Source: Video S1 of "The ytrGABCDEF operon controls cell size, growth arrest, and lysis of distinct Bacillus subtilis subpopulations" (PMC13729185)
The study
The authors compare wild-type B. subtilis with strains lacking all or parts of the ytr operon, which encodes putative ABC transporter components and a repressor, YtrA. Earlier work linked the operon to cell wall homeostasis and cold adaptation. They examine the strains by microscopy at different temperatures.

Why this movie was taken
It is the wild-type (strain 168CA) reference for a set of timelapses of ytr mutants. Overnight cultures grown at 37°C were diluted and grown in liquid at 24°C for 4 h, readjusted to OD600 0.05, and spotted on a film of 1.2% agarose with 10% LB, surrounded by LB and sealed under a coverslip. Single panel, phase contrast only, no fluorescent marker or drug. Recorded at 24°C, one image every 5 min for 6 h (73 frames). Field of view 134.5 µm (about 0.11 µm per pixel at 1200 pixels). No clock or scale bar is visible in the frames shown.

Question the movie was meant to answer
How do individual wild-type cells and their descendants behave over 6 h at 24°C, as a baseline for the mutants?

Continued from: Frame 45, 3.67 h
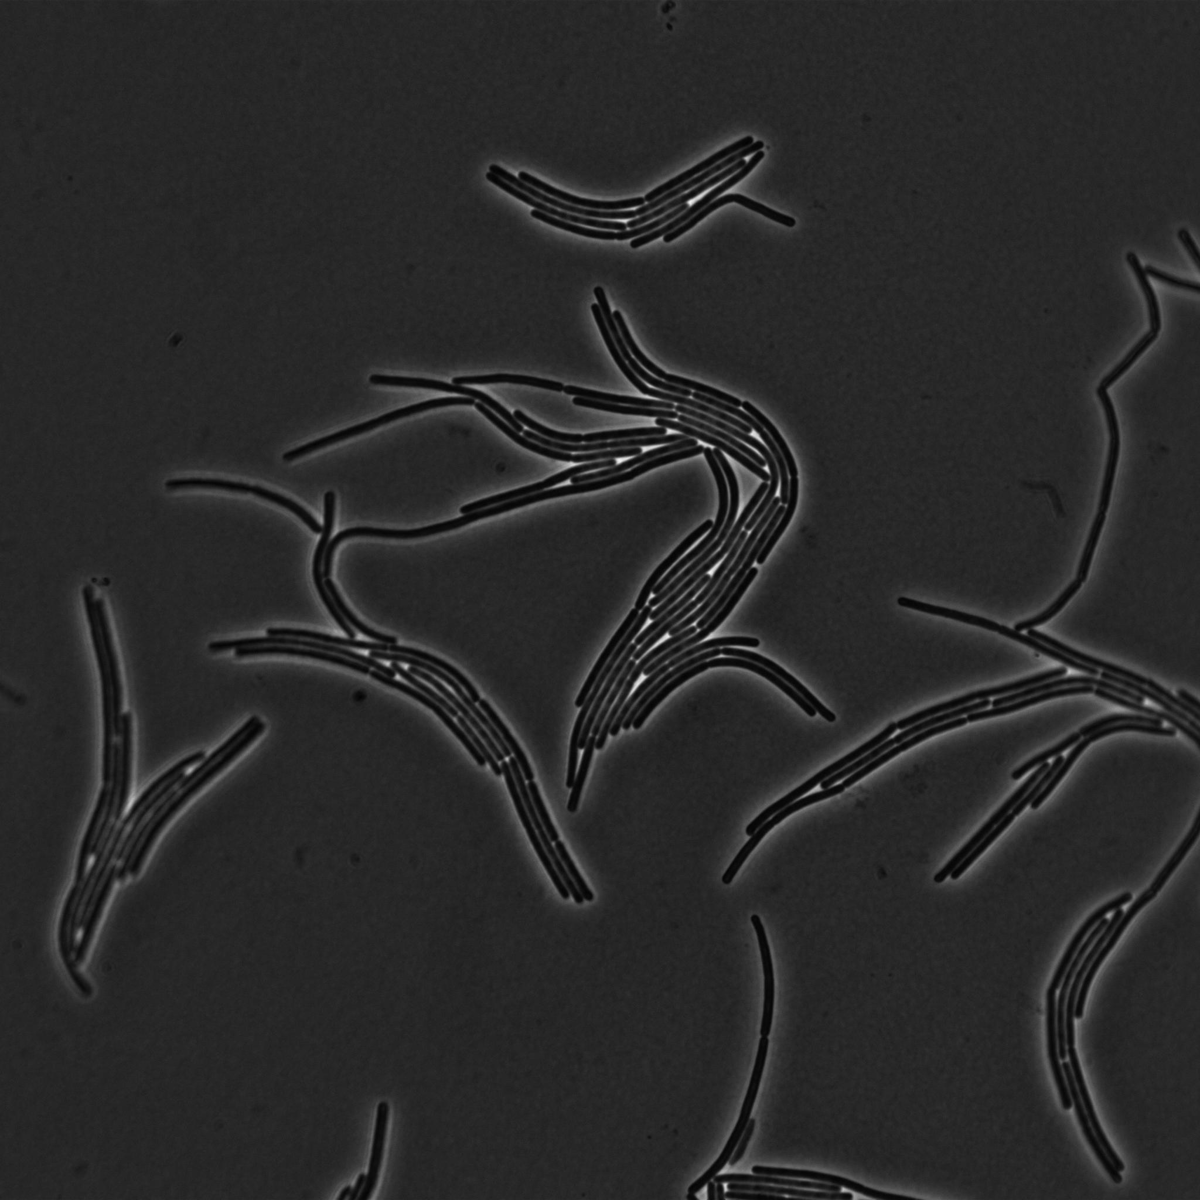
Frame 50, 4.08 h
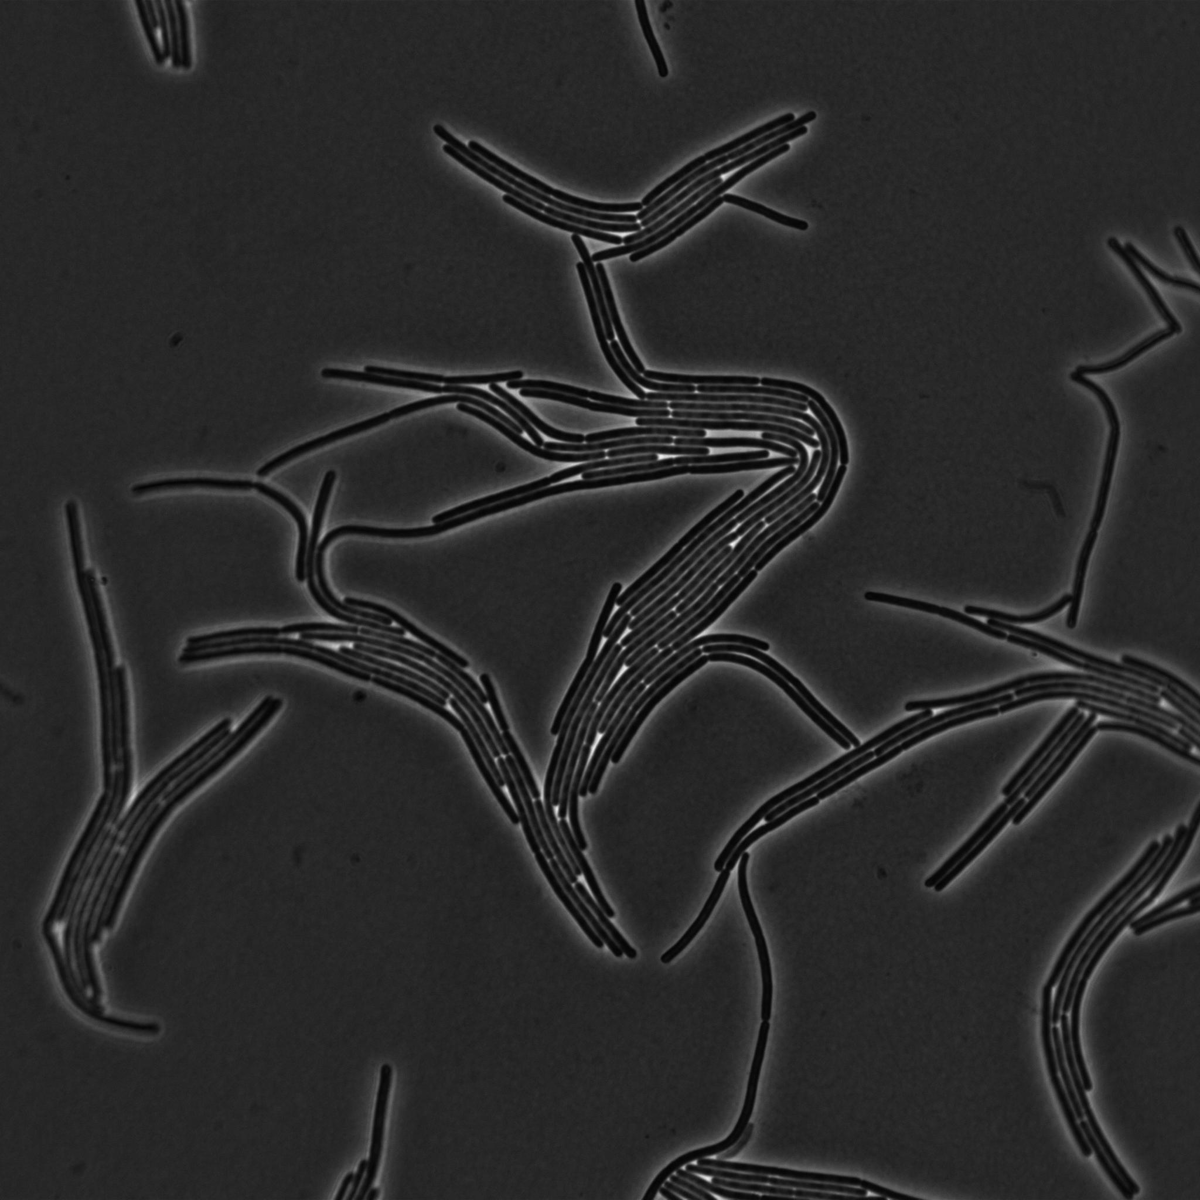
Steady elongation is now joining separate lineages into a network. Two cells or chain segments and the topmost bundle lengthened about 1.35–1.4-fold in 25 min, a doubling time near 0.85–0.95 h, so contact has not visibly slowed growth. The tip of the central bundle meets the lower-left lineage by 3.75 h, bends by 3.83 h and then grows along it, so that the two begin to form a shared tail. Its upper arm and splayed cells reach other neighbours by about 4.08 h, while the lower chain meets the right lineage. Alignment through steric contact remains sufficient to explain this.

The central bend tightens into a hairpin as upper-arm cells slide into it, probably because growth along both arms exceeds the space inside the curve. The upper-right chain, abutting the right lineage, breaks at its end hinge, and by 4.08 h its sister poles have passed each other. Its other hinges sharpen, strengthening the case for partly cleaved septa. No intact cell visibly lysed.

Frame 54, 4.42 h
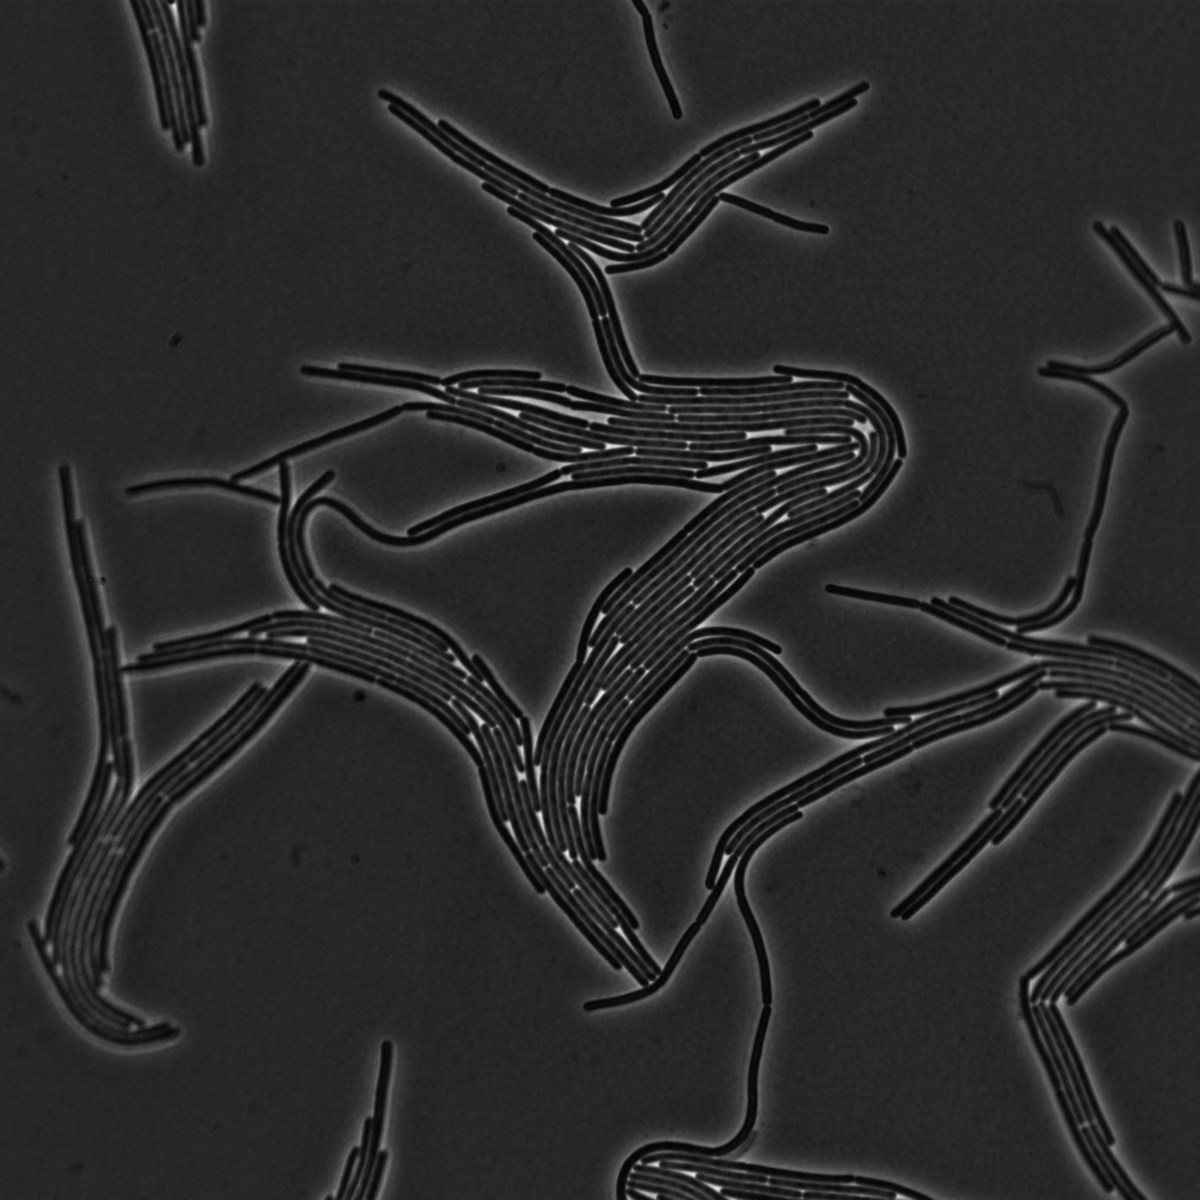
Growth stays on its plateau: the topmost bundle and the splayed central cells lengthened roughly 1.25–1.3-fold in 20 min, a doubling time near 0.9–1.05 h. Crowding therefore has not visibly slowed wall synthesis, but growth is now bending whole bundles at their division sites.

The lower-right bundle, smoothly curved at 4.08 h, folds into a sharp angle by 4.33 h, where several cell poles line up across neighbours. Near-synchronous divisions among relatives probably leave such a shared weak plane, which yields under compression.

Contacts redirect growth too. The splayed central pair bends and slides along the right lineage, while a lower cell tip meets the end of the lower-left lineage, the leading part of the shared tail, at 4.17 h and its chain then hinges there. The far-left lineage also joins the network by about 4.4 h.

The hairpin pushes outward as its inner cleft closes, and sister poles slip apart along its outer edge by 4.33 h. Upper-right hinges separate likewise, as partial cleavage predicted. No intact cell visibly lysed.

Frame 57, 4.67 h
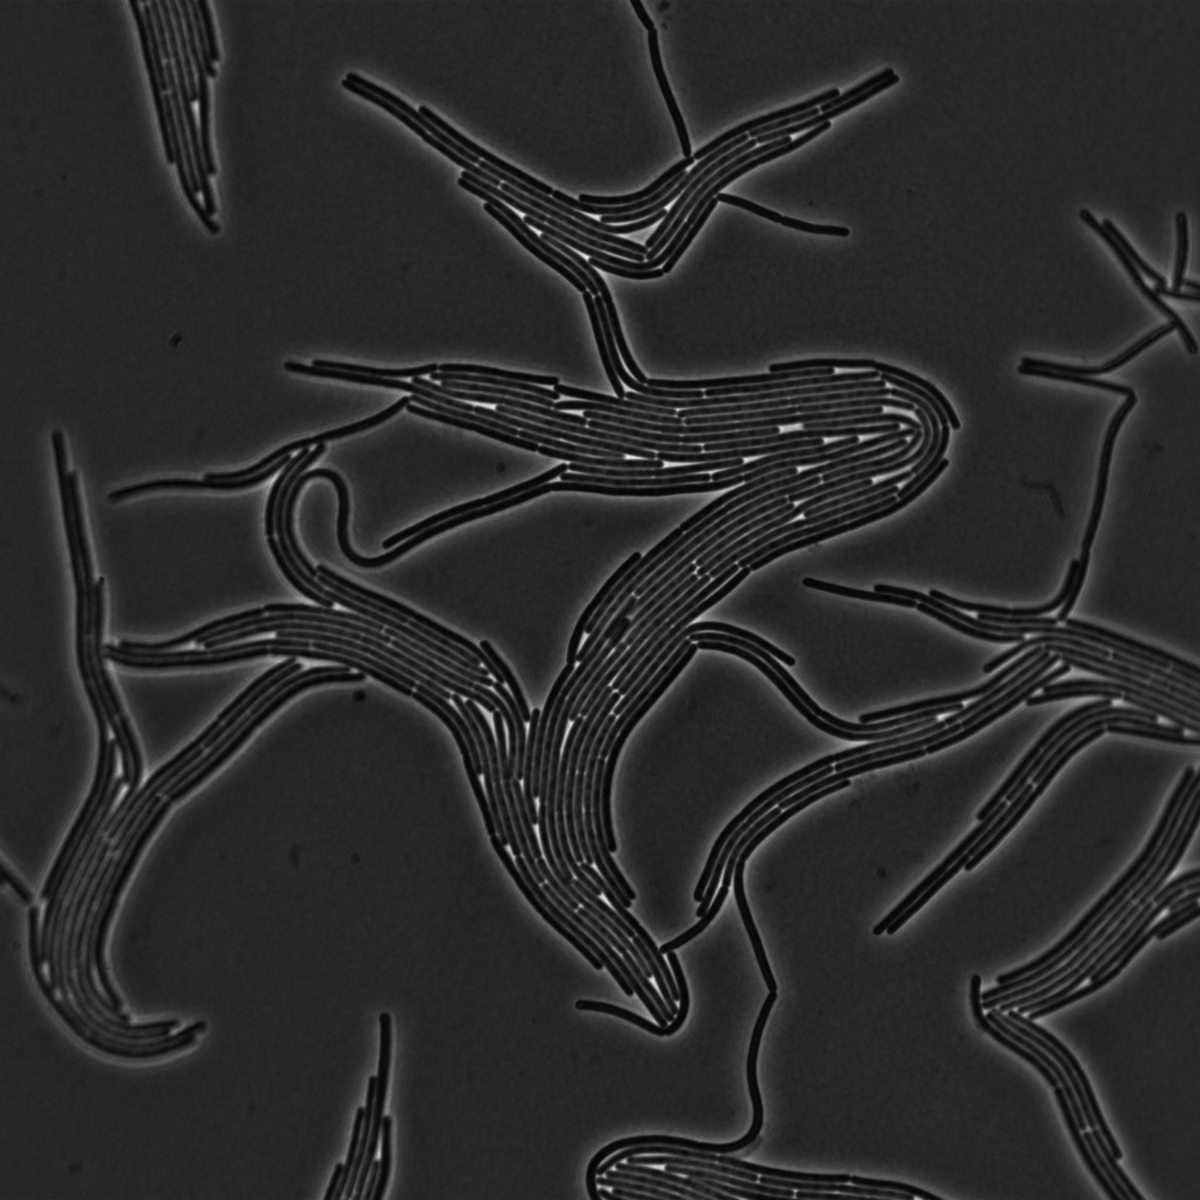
Growth is close to its plateau: one splayed central cell lengthened about 1.2-fold in 15 min, a doubling time near 1 h. With ends increasingly hemmed in, more of this elongation becomes bending. The hairpin advances about 6 µm, and outer sister poles separate around its apex.

Cell wall and partly split septa respond differently. In the loop left of the centre, a chain pinned between lineages curls into a tight S without visibly breaking, so the wall bends smoothly there. The lower-right fold instead sharpens at its shared junctions, and a cell pole juts out by 4.67 h. The shared tail pushes into the crossing chain from 4.50 h, wrapping it around the bundle's tip.

Inside the central bundle, a short darker patch appears by 4.58 h and reaches about 3 µm by 4.67 h. A cell is probably overlapping its neighbour, an early sign of compression forcing growth out of plane; denser cytoplasm is a less likely alternative. New contacts form at the topmost bundle, where a chain arrives from above, and at the far-left bundle. No intact cell visibly lysed.

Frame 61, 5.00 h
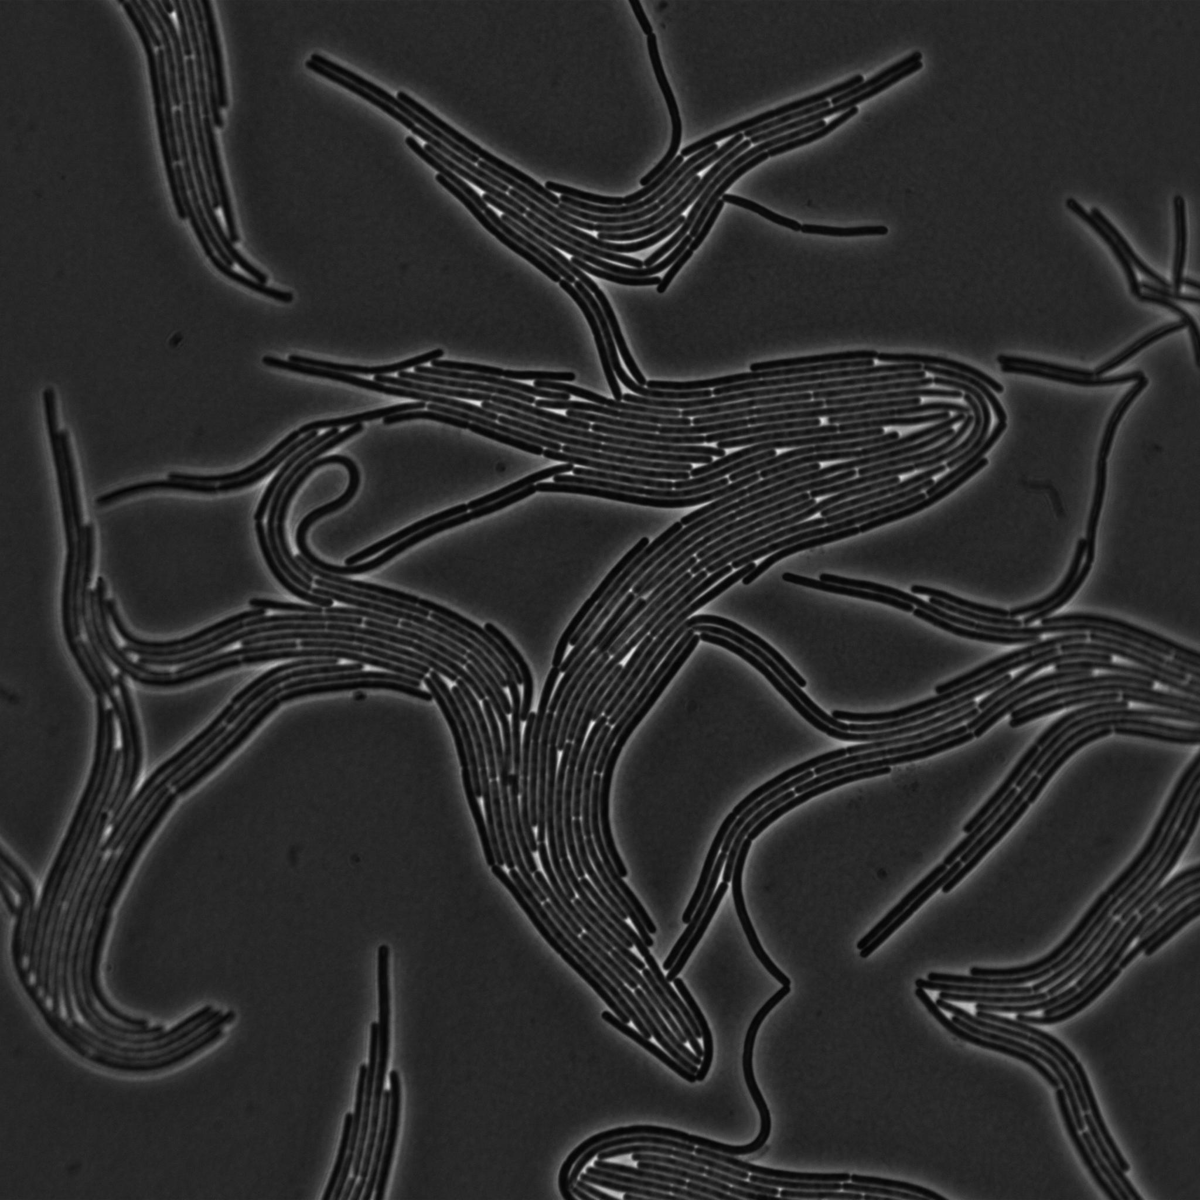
Growth brakes sharply. Total visible cell length, which had doubled about every 0.9 h, slows from about 4.75 h and is accumulating at a doubling time near 2 h by 5.0 h. The spacing of junctions within the bundles shows the same drop, so cells leaving the field do not explain it. The most tightly packed cells slow first, at 4.75–4.9 h, and thinner bundles follow, while the free-ended chain beside the topmost bundle, descended from the shortest founder, keeps pushing outward until about 4.9 h. That order would fit a resource running short where cells are densest, perhaps oxygen under the sealed coverslip or a preferred nutrient in the dilute LB, but the movie reports neither.

Residual elongation still slides and bends cells. The hairpin advances about 5 µm while its rounded apex sharpens to a point from about 4.83 h; an outer junction there has probably yielded, and widening gaps behind it suggest the outer cells are being carried away from the inner ones. The lower-right fold extends its tip about 6 µm as its arms close, and the pinned S tightens into a hook without visibly breaking. The crossing chain lies flush around the shared tail by 4.83 h.

Out-of-plane growth is spreading. The dark patch in the central bundle lengthens to about 6 µm, like a cell wedging over or under its neighbours, and a second appears in the shared tail by 4.92 h. No intact cell visibly lysed.

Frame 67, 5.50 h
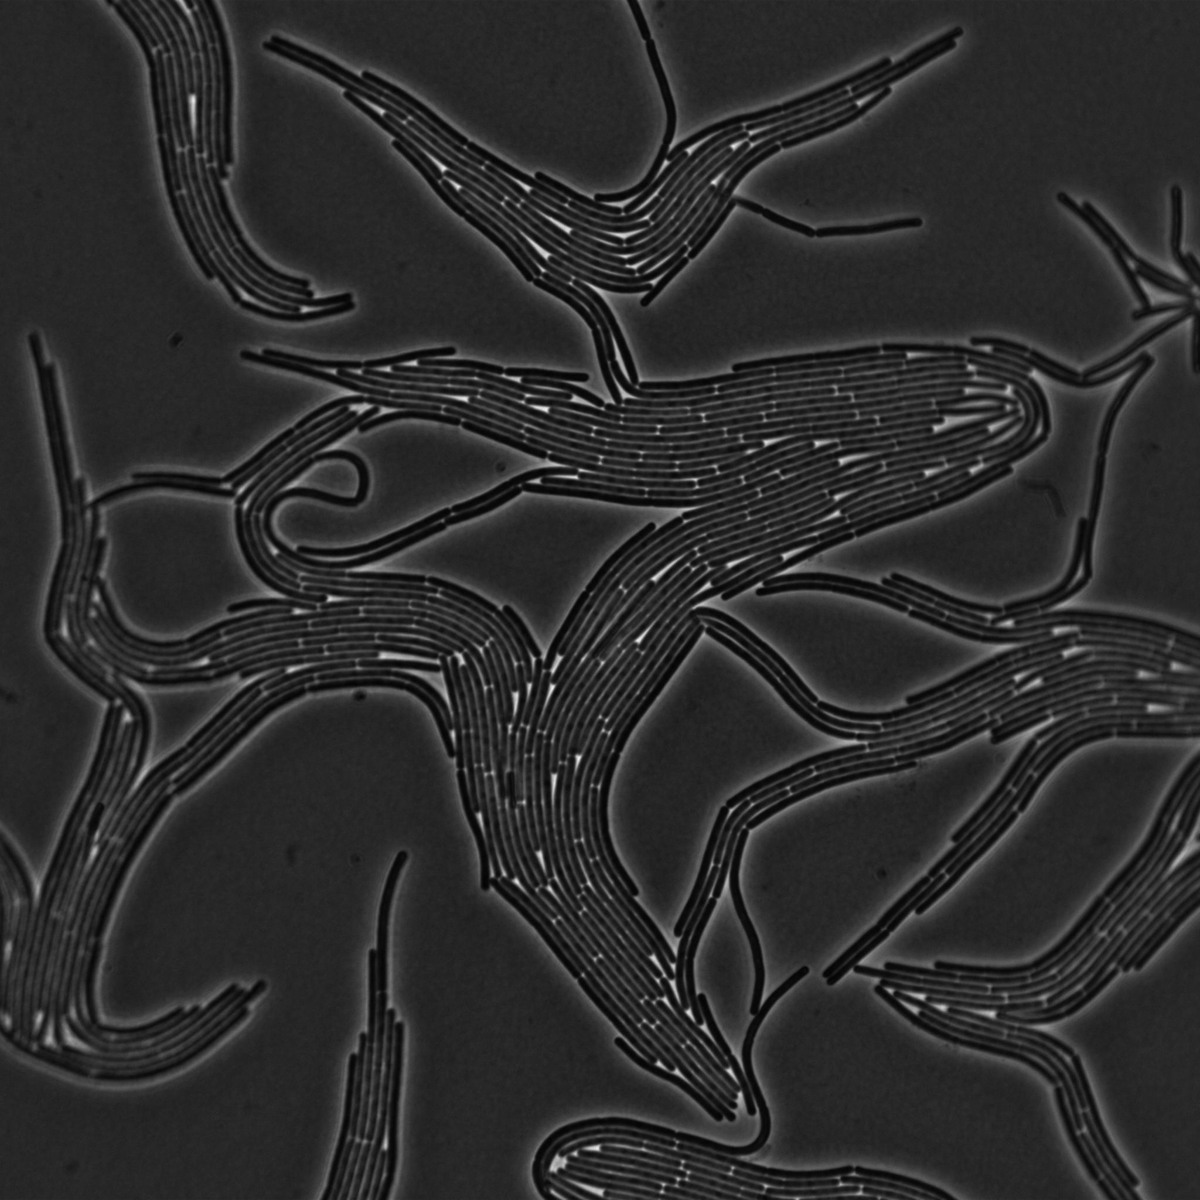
The slowdown deepens across the field. Visible cell length gains only about 1.18-fold in 30 min, a doubling time near 2 h, and the packed bundles expand more slowly still, near 2.4–2.9 h. The outer segment of the topmost bundle's free-ended chain gains about 1.24-fold, a doubling time near 1.6 h. Because even this open-ended chain has slowed, compression alone is an unlikely cause; local depletion of oxygen or of the dilute LB, strongest inside the bundles, is my guess.

Separation continues. The thin lower chain's hinge parts by about 5.25 h and its sister poles overlap, while the wrapped tip of the shared tail opens into separate poles by 5.50 h. The lower-left bundle turns sharply where several poles line up, as a shared weak plane would predict, and the tip of the lower-right fold meets the right lineage.

The pinned hook develops a corner from about 5.42 h, so it probably contains a septum, and its earlier smooth curve did not show a single uninterrupted wall. The hairpin advances about 5 µm, more slowly than before, and its apex rounds again as it meets the upper-right chain, which bends along it.

Cells also leave the single layer. From about 5.3 h the inner end of the free-ended chain starts to cross the topmost bundle's edge at a steep angle, which is possible only above or below those cells. Dark overlapping cells also persist in the shared tail and the far-left bundle. No intact cell visibly lysed.

